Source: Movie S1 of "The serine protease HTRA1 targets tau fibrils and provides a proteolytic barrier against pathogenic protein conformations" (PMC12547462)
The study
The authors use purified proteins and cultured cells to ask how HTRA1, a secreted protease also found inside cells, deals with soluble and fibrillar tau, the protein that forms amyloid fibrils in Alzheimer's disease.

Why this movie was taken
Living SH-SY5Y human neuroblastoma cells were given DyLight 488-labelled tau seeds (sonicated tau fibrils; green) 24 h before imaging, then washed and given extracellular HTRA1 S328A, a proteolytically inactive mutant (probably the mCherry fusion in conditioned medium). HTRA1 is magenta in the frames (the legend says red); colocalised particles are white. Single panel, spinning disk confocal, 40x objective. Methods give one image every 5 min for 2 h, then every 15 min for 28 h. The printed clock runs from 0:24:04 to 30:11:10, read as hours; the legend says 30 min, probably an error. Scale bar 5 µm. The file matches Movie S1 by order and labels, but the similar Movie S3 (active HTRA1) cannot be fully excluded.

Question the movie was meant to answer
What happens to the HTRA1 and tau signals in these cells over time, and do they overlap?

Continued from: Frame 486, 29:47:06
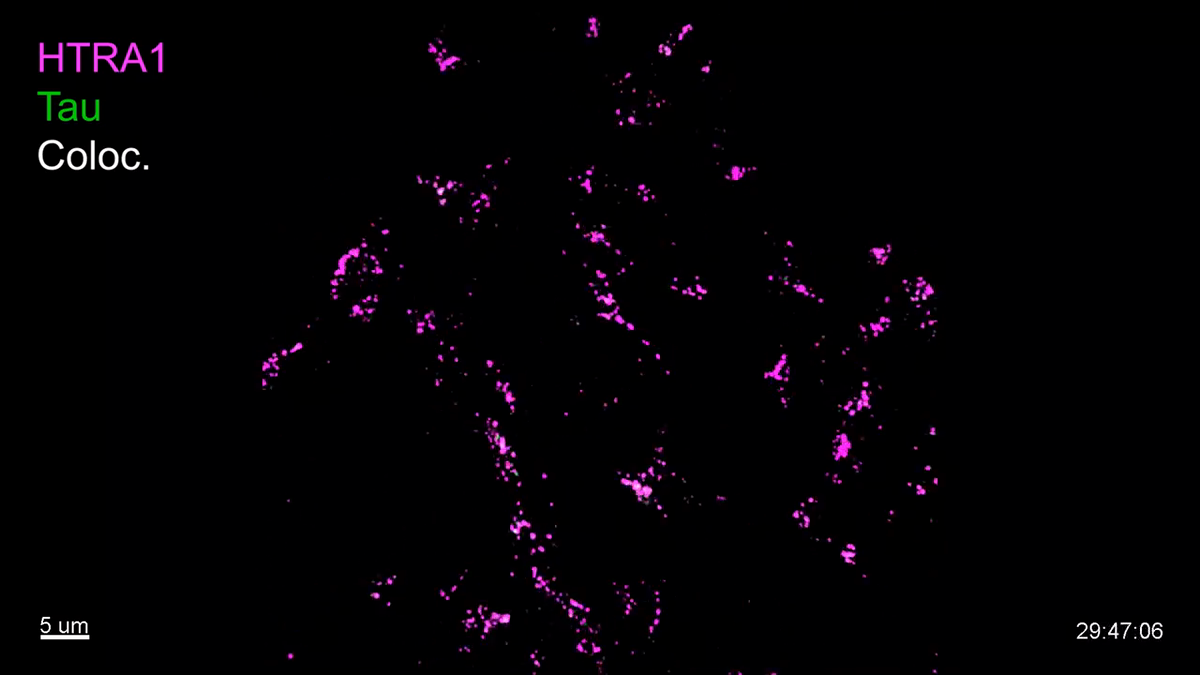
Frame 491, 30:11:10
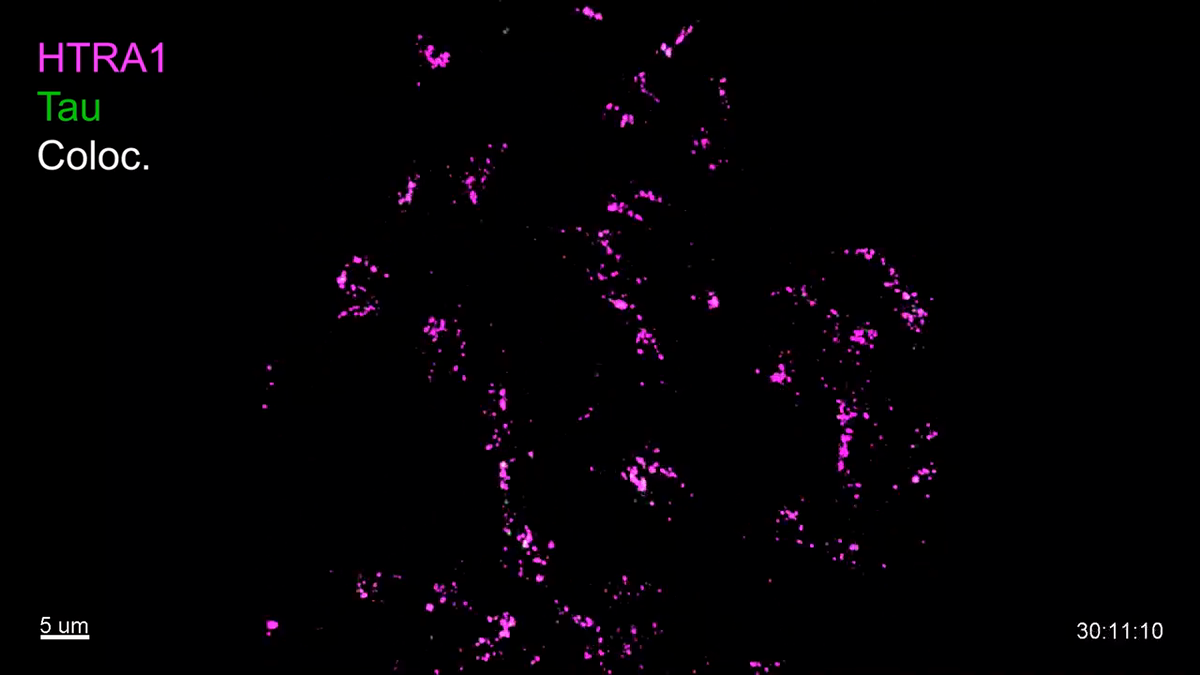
The cells finish the recording full of HTRA1 S328A, which has levelled off since about 27:30, but with tau reduced to less than a tenth of its starting signal and almost all of it inside HTRA1-positive puncta. Their vesicles are again being rearranged. In the right-hand cells, two HTRA1-rich clusters link into an arch by 29:53 to 29:59 and stay that way. Below it, a compact clump stretches and by 30:11 lines up with the cluster above into a narrow row, probably vesicles drawn along a process, or two cells meeting. The strongly overlapping cluster to their left loosens by 29:59 and regathers by 30:11 with its overlap intact, again favouring tau and HTRA1 in shared vesicles. The outer-left row dwindles to a few puncta at the edge of the field by 29:59, most simply because its cell is leaving view.

Across the movie, HTRA1 S328A reaches tau-loaded compartments within hours and persists there, also accumulating where tau is scarce, while tau fades from about 4 h onward. Overlap cannot prove binding, and fading tau cannot show degradation, since bleaching and cells leaving also reduce it; without active protease here, the movie cannot test cleavage.

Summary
SH-SY5Y cells loaded with tau seeds hold them in scattered puncta, probably late endosomes and lysosomes, though no compartment marker confirms this. At 0:24, HTRA1 S328A is undetectable. Overlap is first faint at about 2:48, spreads to several puncta per cell by 7:55, and HTRA1-dominated puncta, seen from about 6:00, multiply after 9:43. By about 15:26, HTRA1 outweighs tau in most clusters, as expected if cells keep endocytosing HTRA1 after the seeds were washed away. HTRA1 rises fastest between 15:26 and 19:15, then more slowly, and levels off only after about 27:30, remaining punctate while migration, reshaping and vesicle transport rearrange the clusters. Tau, overlap included, is steady to about 4:06, then falls to about two-thirds of its start by 7:55, a third by 15:26, a quarter by 19:15 and less than a tenth by 30:11. Because this HTRA1 is catalytically dead, its cleavage cannot explain that; cellular proteolysis, dilution by division, tau-rich cells leaving the field, bleaching or focus could.

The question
HTRA1 rises from undetectable (0:24) to abundant in most clusters (19:15 onward) and stays. Tau begins abundant and fades. Overlap hides some tau-only signal, but total tau drops too. The signals do overlap, first faintly at 2:48, clearly at 4:06 and widely by 7:55. The share of tau area carrying HTRA1 grows from about 14% at 7:55 to 47% at 11:44, 84% at 19:15 and 97% at the end. The reverse share falls: about nine-tenths of HTRA1 area carries tau at 7:55, half at 15:26 and under a tenth at 30:11. Overlap that survives cluster movement and spreading after 28:10 supports shared vesicles. The movie answers clearly that the signals overlap and that tau dims, but not why, and HTRA1 brightness is partly clipped. It shows neither direct binding nor what active HTRA1 would do.

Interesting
First, HTRA1 collects where tau is scarce, from about 6:00. It probably enters without riding on tau (fairly confident), although undetected tau or uptake through the mCherry tag is possible. Test unseeded cells, mCherry alone and endocytosis inhibitors, with a lysosome marker.

Second, neighbouring puncta load unequally. One dense tau mass stays HTRA1-free until an overlap-rich cluster moves against it at about 16:40, and some of its puncta stay HTRA1-free to about 19:03. A nearly stationary tau punctum never gains detectable HTRA1 between 19:15 and 23:40. Tau vesicles may differ in fusion with new cargo, dense fibrils may be poorly accessible, and some seeds may be extracellular; the cause is uncertain. Test by quenching surface dye, marking endosomes and lysosomes, and using correlative electron microscopy.

Third, tau falls despite inactive protease. In the study's PBS movie (S4) punctate tau signal is similar after about 30 h, and with active HTRA1 (S3) it falls to about a quarter. That tempts one to credit HTRA1 itself: inactive HTRA1 remodels alpha-synuclein fibrils (PMC10948756), and loosened tau might be easier for lysosomes to degrade (low confidence). But this movie has about 300 images at 6 min intervals, whereas S3 and S4 were mostly spaced 15 min, so bleaching could be heavier, and the stationary HTRA1-free punctum lost at least half its tau signal. Steady tau in the first four hours argues against constant bleaching alone, unless incoming cells hid it. mCherry can also be cut from fusion partners and persist in lysosomes (PMC3931630), so late HTRA1 signal may partly be tag. Quantify tau per cell with mutant, active and no HTRA1 at equal light dose, add lysosomal protease inhibitors, and blot for tau and intact fusion protein.

